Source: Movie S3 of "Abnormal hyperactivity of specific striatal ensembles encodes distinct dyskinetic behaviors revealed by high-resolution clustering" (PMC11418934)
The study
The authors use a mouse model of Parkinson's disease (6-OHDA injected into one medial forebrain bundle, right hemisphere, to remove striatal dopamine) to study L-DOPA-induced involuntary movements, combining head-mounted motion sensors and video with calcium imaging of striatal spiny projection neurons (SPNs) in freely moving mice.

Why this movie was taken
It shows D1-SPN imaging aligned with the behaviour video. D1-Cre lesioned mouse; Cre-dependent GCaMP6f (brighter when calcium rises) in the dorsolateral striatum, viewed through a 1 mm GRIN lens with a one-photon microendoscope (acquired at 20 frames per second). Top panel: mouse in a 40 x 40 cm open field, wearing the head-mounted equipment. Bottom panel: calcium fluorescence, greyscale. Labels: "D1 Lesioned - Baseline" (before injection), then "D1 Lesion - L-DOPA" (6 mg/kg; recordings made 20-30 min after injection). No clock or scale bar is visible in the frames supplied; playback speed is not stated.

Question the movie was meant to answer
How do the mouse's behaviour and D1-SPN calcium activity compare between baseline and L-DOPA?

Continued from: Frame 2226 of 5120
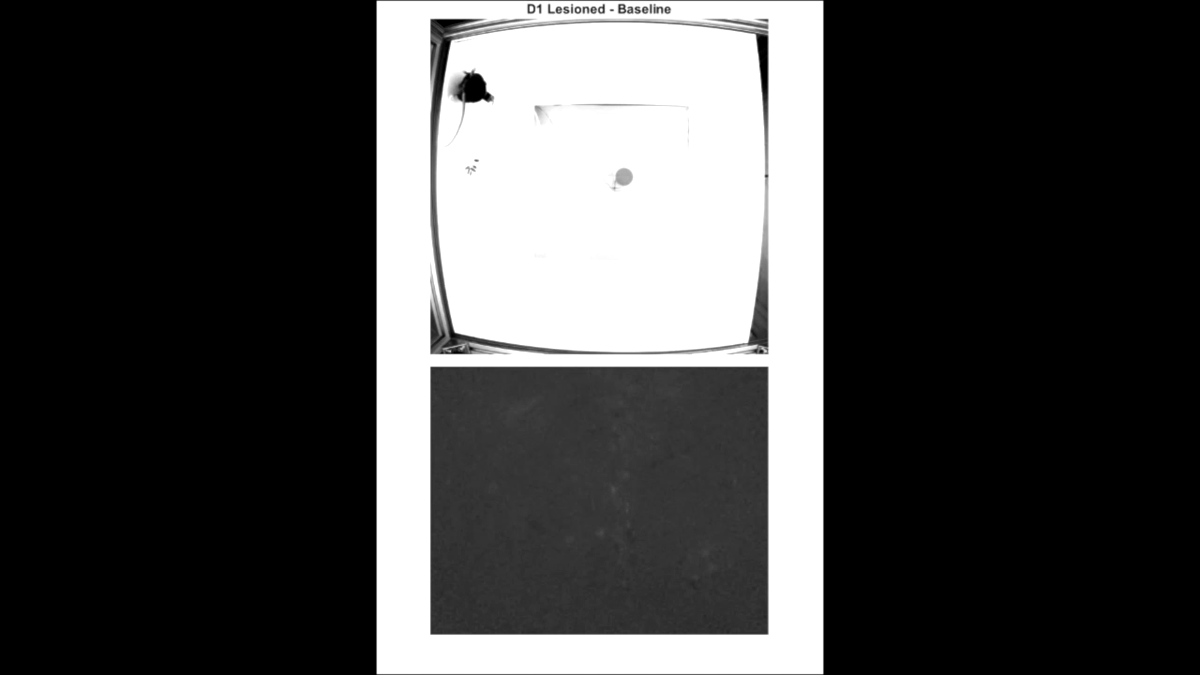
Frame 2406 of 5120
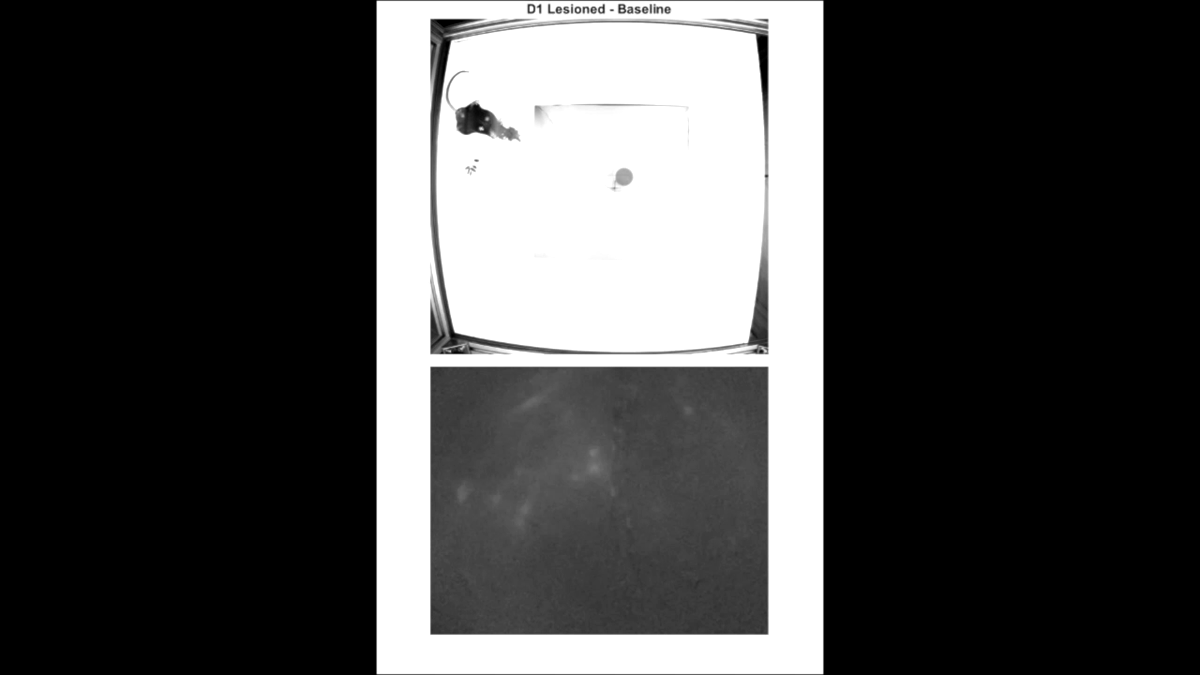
The D1-SPNs probably fire together in a burst brighter and hazier than the last one, after the mouse had been nearly motionless and the population almost silent. One source beside the central line lights first. By the next view GCaMP6f is raised at several discrete sites on one side of the line and faintly at one beyond it, within a wide haze. The previous burst had separate sites on both sides; this one is more local. Shared cortical or thalamic input reaching somata and neuropil could explain this, as could out-of-focus cells. The whole field also brightens, which might be partly optical, but the separate spots argue for real calcium rises.

Before that, the mouse turns out of its compact posture to lie along the wall, to its left when seen from below, then swings to its right toward the arena (if the image was not flipped) and holds still. Only isolated, changing sites brighten during these larger movements. The burst instead coincides with a slight head shift, with the trunk still in place. It could precede a new movement, like the earlier bursts at release from a pause, but no step has followed yet. Ensemble size clearly does not follow movement size here.

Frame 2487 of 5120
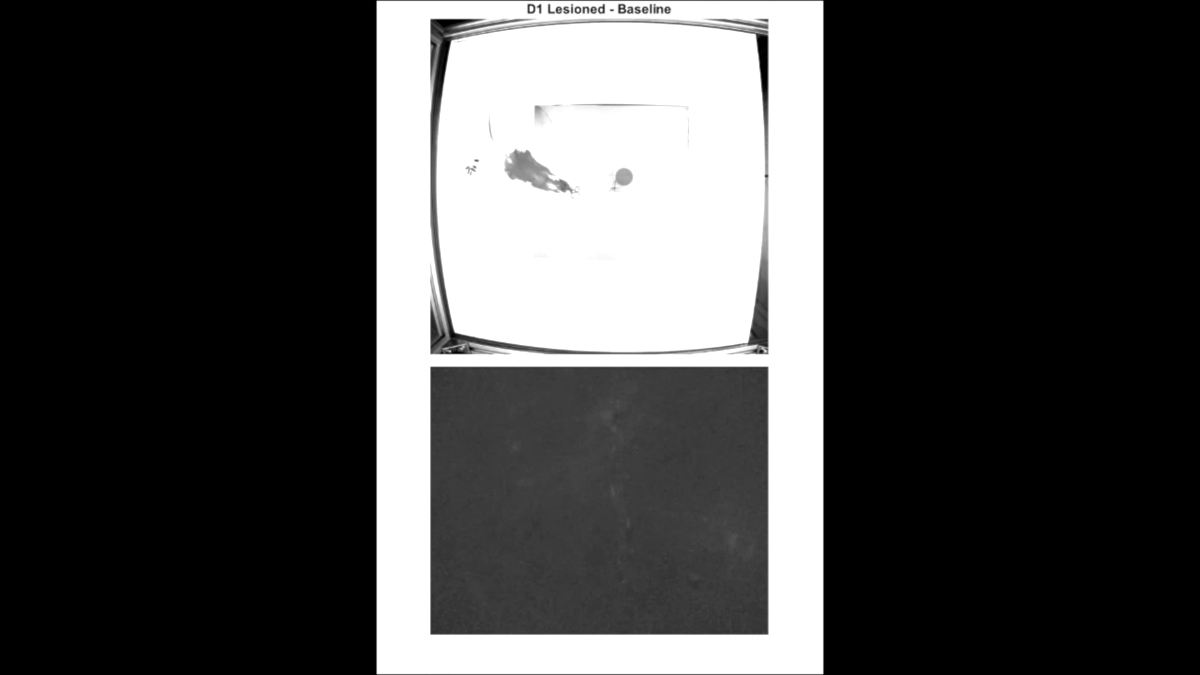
The burst ends before sustained walking begins, so these D1-SPNs seem to be recruited around the change from pause to movement, not by walking itself. As the forebody swings to the mouse's left, seen from below and if the image was not flipped, over nearly planted hindquarters, the burst peaks at once. The haze and the spots beside the central line then fade, while an elongated patch near the field's edge brightens. Another compact source stands out, with fine curved lines around it: perhaps active dendrites or axons, or vessel edges exposed by tissue motion.

Only that source remains distinct as the body starts forward, and it dims over several views, consistent with slow calcium clearance or a few continuing spikes. The mouse then curves right and walks off the wall into the arena with the population nearly silent; faint signals at the central line and far side come last.

A step has now followed this burst, a third episode in this order, probably driven by shared cortical or thalamic input. Turning still accompanies stepping, so the trigger is unresolved.

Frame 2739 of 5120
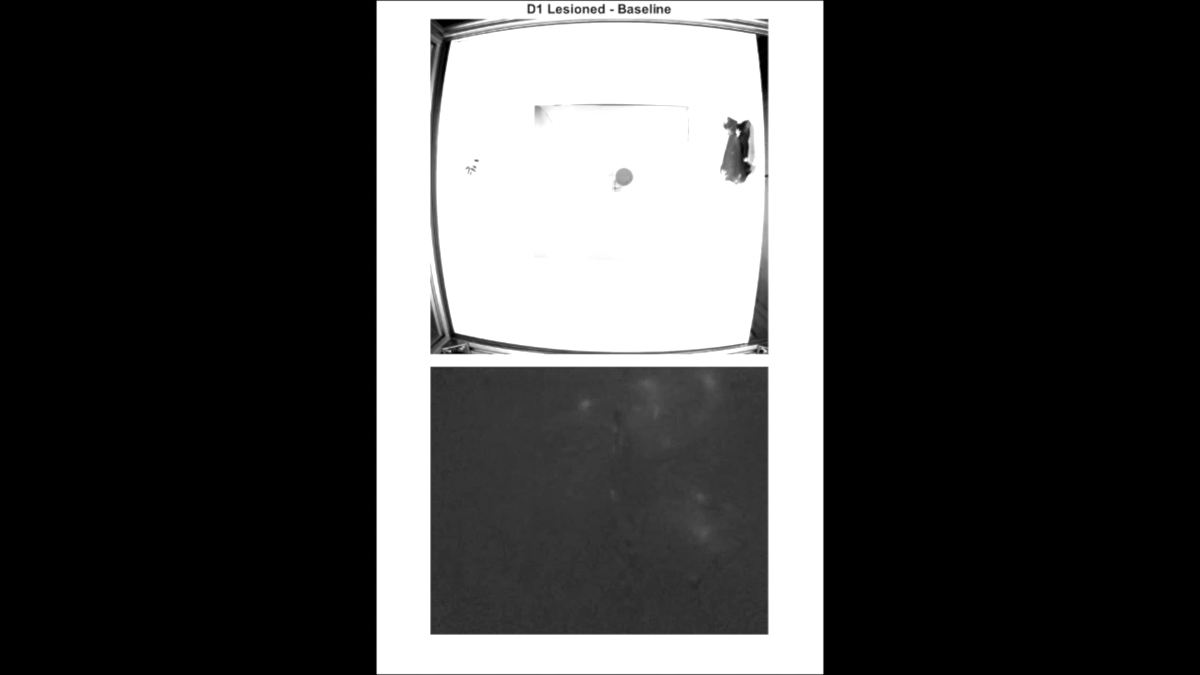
The D1-SPNs fire a scattered burst in the middle of a walk, so my claim that they are recruited at the change from pause to movement, and not by walking itself, was too strong. As the mouse crosses the open arena at about 15 cm/s, GCaMP6f brightens in a compact source with fine radiating branches, like an SPN with calcium in its dendrites, and in other separate sites. That cell then dims in place while a partly different set of spots appears.

The mouse nearly stops before the far wall, bends its forebody left and straightens (seen from below, if the image was not flipped), and the population falls almost silent. As it moves again and begins a rightward turn onto the wall, a second branched source lights beside the central line, joined by a patch beyond the line. These shrink to a small spot and the field is quiet again for the rest of the turn. A broader group, most of it beyond the line, brightens once the mouse is along the wall.

Leaving the pause was thus again accompanied by firing, but so were mid-walk and wall-following. Residual cortical or thalamic input probably drives changing ensembles, without a consistent link to starting, turning or speed here.

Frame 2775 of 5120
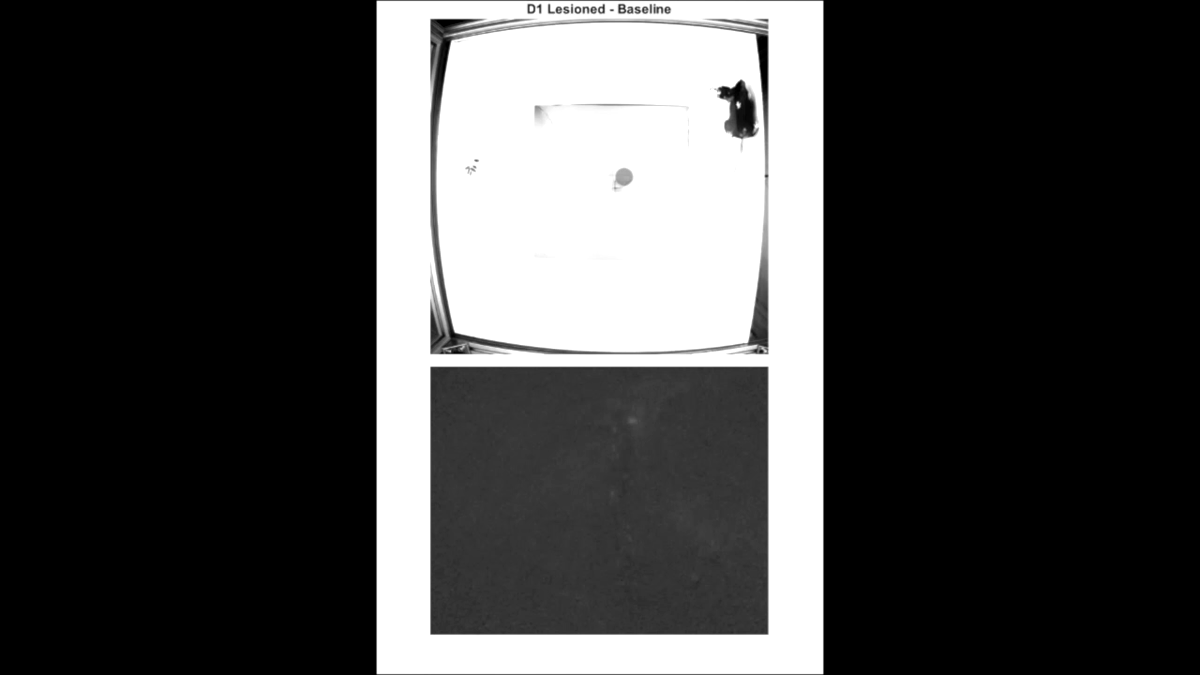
The broad D1-SPN burst collapses while the mouse is still moving along the wall, probably because the shared input was brief and each cell then cleared its calcium. The sites do not fade together. The one across the central line dims first, while a compact source in the group near the field's edge and a more distant site hold or sharpen before they too decline. The population is nearly silent as the mouse slows. A single compact spot then rises beside the central line and lasts to the end, as forward movement picks up again. It lies apart from the earlier sites, so a different D1-SPN, or a few close together, was probably recruited.

The mouse advances less than a body length with its trunk straight. Its head-mounted equipment leans toward the arena again, although the wall is now on the opposite side of its body from before. That is what a tall object seen from below would show at any wall, so it indicates neither orienting to the arena nor a postural bias.

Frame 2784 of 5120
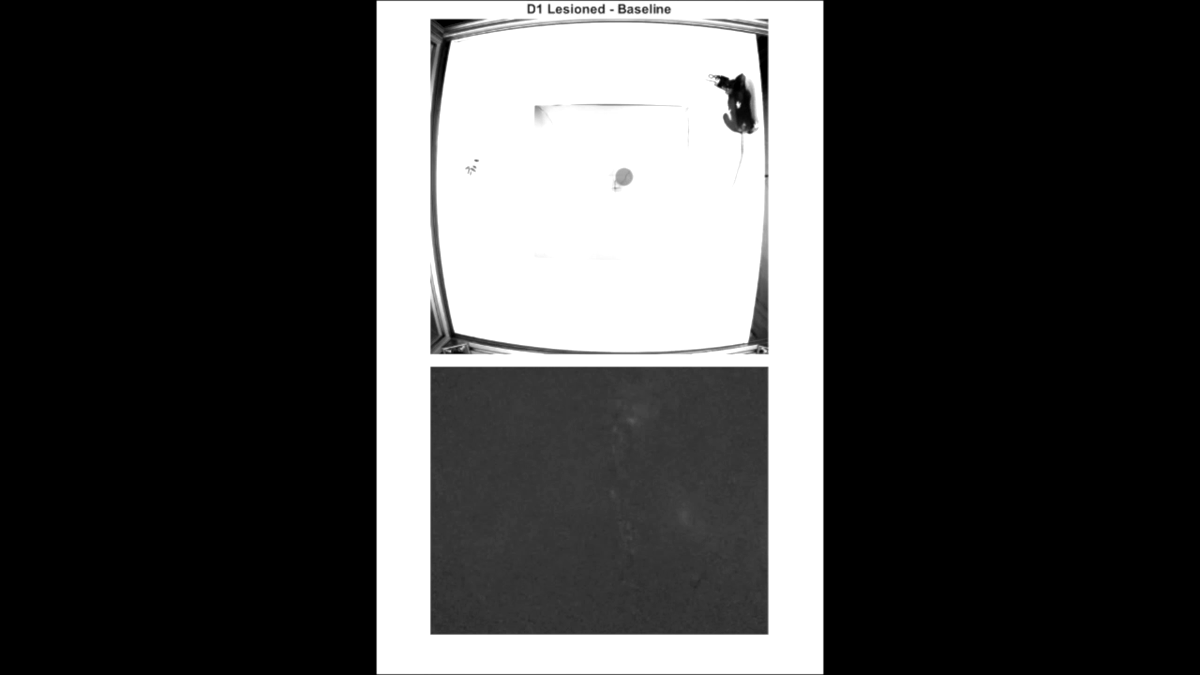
The active D1-SPN ensemble keeps shifting, with one site waning as another is probably recruited, so input still seems to reach direct-pathway cells in small, staggered groups. The compact spot beside the central line dims in place but is not lost, and weak haze persists around it. That fits calcium clearing after a short burst, perhaps with a few continuing spikes. Meanwhile GCaMP6f rises in a soft patch farther from the line on the same side. Its blurred outline suggests an out-of-focus SPN or neuropil, so it cannot be assigned to one cell.

The mouse advances only slightly along the wall in this short interval, its trunk unchanged. No turn accompanies the new patch, so nothing here ties it to movement toward or away from the lesioned side.

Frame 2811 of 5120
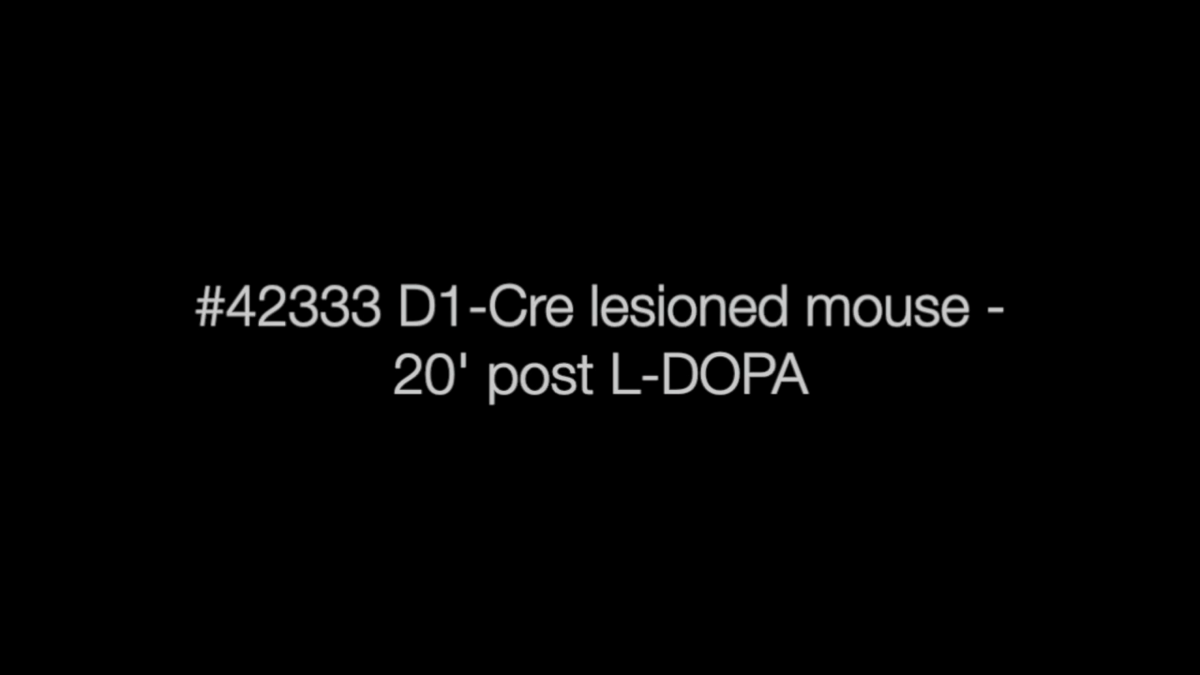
The baseline ends with the D1-SPN ensemble still changing: the compact spot and the soft patch fade almost to background as GCaMP6f rises weakly in small spots and haze across the central line. Residual input probably recruits other direct-pathway cells or neuropil there, while the mouse walks on along the wall. Baseline firing has therefore been sparse and shifting, in bursts that fade within about a second, without a consistent link to movement.

The recording now skips to 20 minutes after L-DOPA, so the drug's onset is not seen. From other work, L-DOPA crosses into the brain and is converted to dopamine, in lesioned striatum largely by serotonin terminals, which cannot regulate its release as dopamine terminals do [PMC4032899]. Supersensitive D1 receptors should then make these SPNs far more excitable. That predicts broader, more sustained calcium signals and contralateral turning or twisting, to the mouse's left. From below, a left turn runs clockwise. Neither cells nor mouse are visible yet to test it.

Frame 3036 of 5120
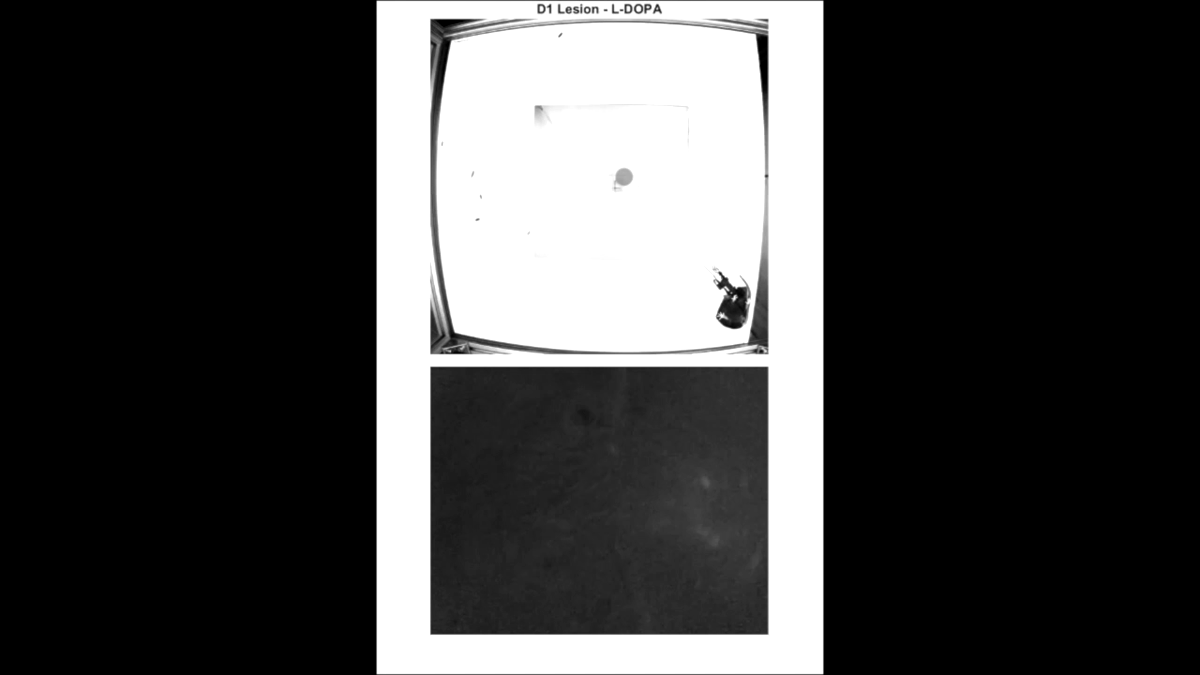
Twenty minutes after L-DOPA, the mouse is compact and rounded near the corner, where at baseline it was usually stretched along a wall. From below, the trunk is a shortened disc with a splayed paw under it, as if the mouse were partly upright; its tail curls forward beside the body and the head-mounted equipment stands out from it. An axial twist would fit supersensitive D1 signalling, but rearing, grooming or simply turning in the corner could look similar in one view. The equipment's angle cannot give the direction of a bend, because its height makes it lean toward the arena centre in this view.

The D1-SPNs do not yet show the broad activation I predicted. GCaMP6f is raised weakly at several sites, most clustered on one side of the field within haze, and the rest is nearly dark. L-DOPA-driven dopamine makes D1-SPNs more responsive, but they still need cortical and thalamic input to fire, so a single view may fall between bursts. Whether these signals persist or recur more often than at baseline, and whether the posture lasts, will be the real test.

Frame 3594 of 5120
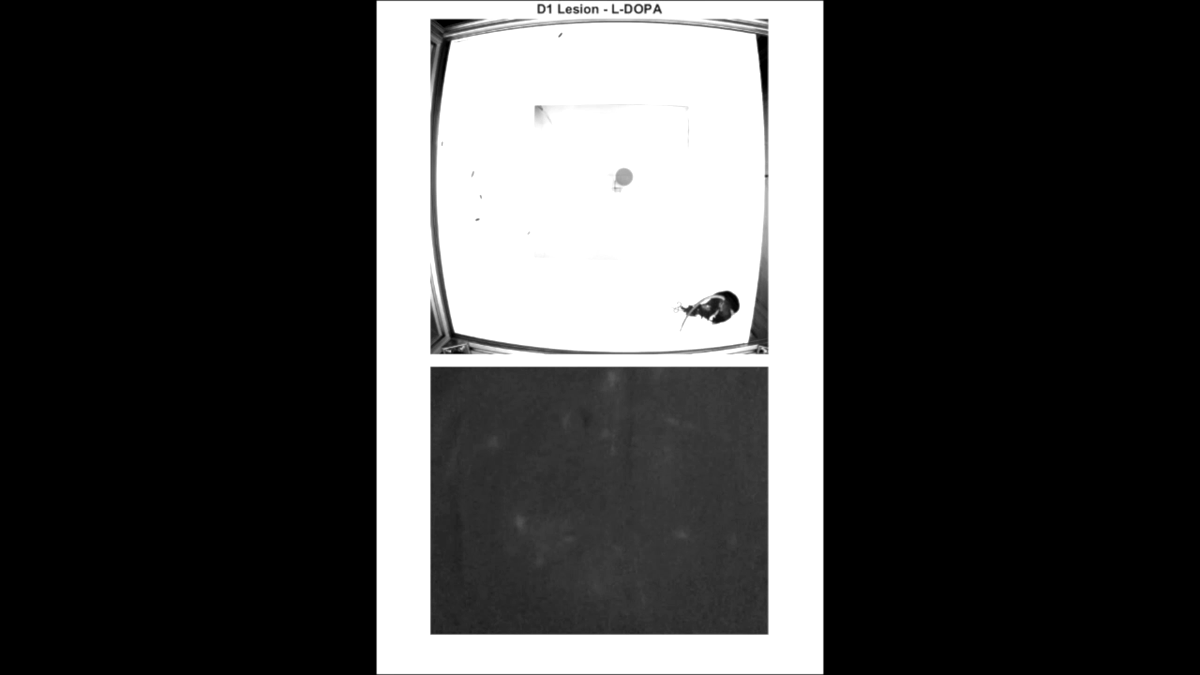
Under L-DOPA the mouse has shifted from travelling along walls to turning on the spot, as expected if supersensitive D1-SPNs drive the body away from the lesioned side. It stays in the corner with the trunk rounded and the tail curled around or over it. Two full turns fit into these nine seconds. In each, tail and head sweep clockwise, which from below is to the mouse's left, contralateral if the image was not flipped. L-DOPA is known to convert the ipsilateral bias of lesioned mice to contralateral rotation [PMC12080562]. Between the turns the mouse holds one rounded posture almost still for about two seconds. In Movie S2, which shows the same stretch, the authors score axial dyskinesia as each turn brings the head out into the arena, with limb dyskinesia inside it, so this is more than grooming.

The D1-SPNs fire in short bursts. GCaMP6f is low before the first turn brings the head out, then rises at scattered sites and swells to a burst of about fifteen on both sides of the central line. Fewer, changing sites follow, and the field is nearly silent in the held posture. A new burst begins about a quarter of a second into the second twist. Dopamine probably lets input tied to these movements recruit cells more readily, without holding them active.

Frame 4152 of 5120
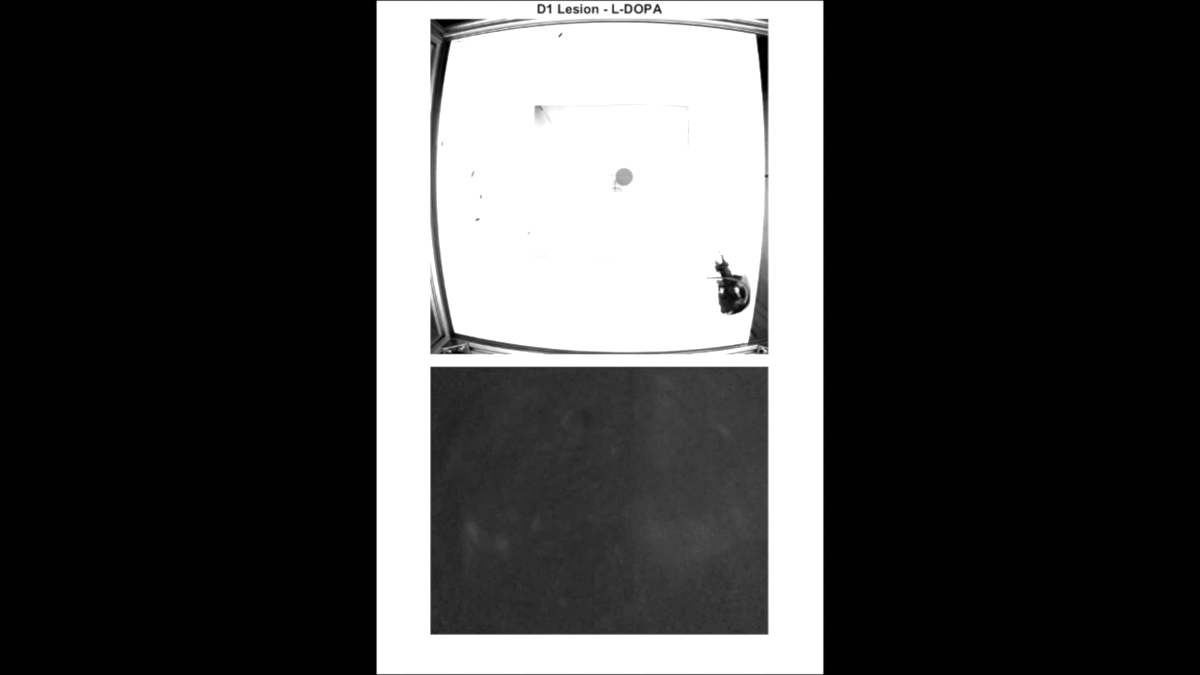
The D1-SPNs keep bursting between quiet gaps, but their firing does not follow every twist. GCaMP6f first rises in haze and a chain of sites beyond the central line as the twisted mouse swings back toward the wall. The population then stays weak for about two seconds, through a bout that the authors score as both axial and limb dyskinesia (Movie S2). One compact cell brightens at its end. The most intense burst so far comes next, between scored bouts, while the mouse is rounded and only slightly moving: haze around the line with many compact sites. It is not broader than the earlier burst. A single compact source outlasts it and fades over about three quarters of a second. Only weak signals accompany the next twist until side haze returns. Supersensitive D1 signalling could help shared cortical or thalamic input recruit more cells at once, yet calcium still clears between bursts.

The mouse never leaves the corner. Its head comes out toward the arena twice more, after about 5 and then 3.6 seconds. The second sweep is again clockwise in the view from below, so leftward; the first is too hidden under the rounded trunk to follow. This strengthens the case for repeated contralateral twisting in place. Cells outside this field, or indirect-pathway cells, must contribute to the quiet bout.

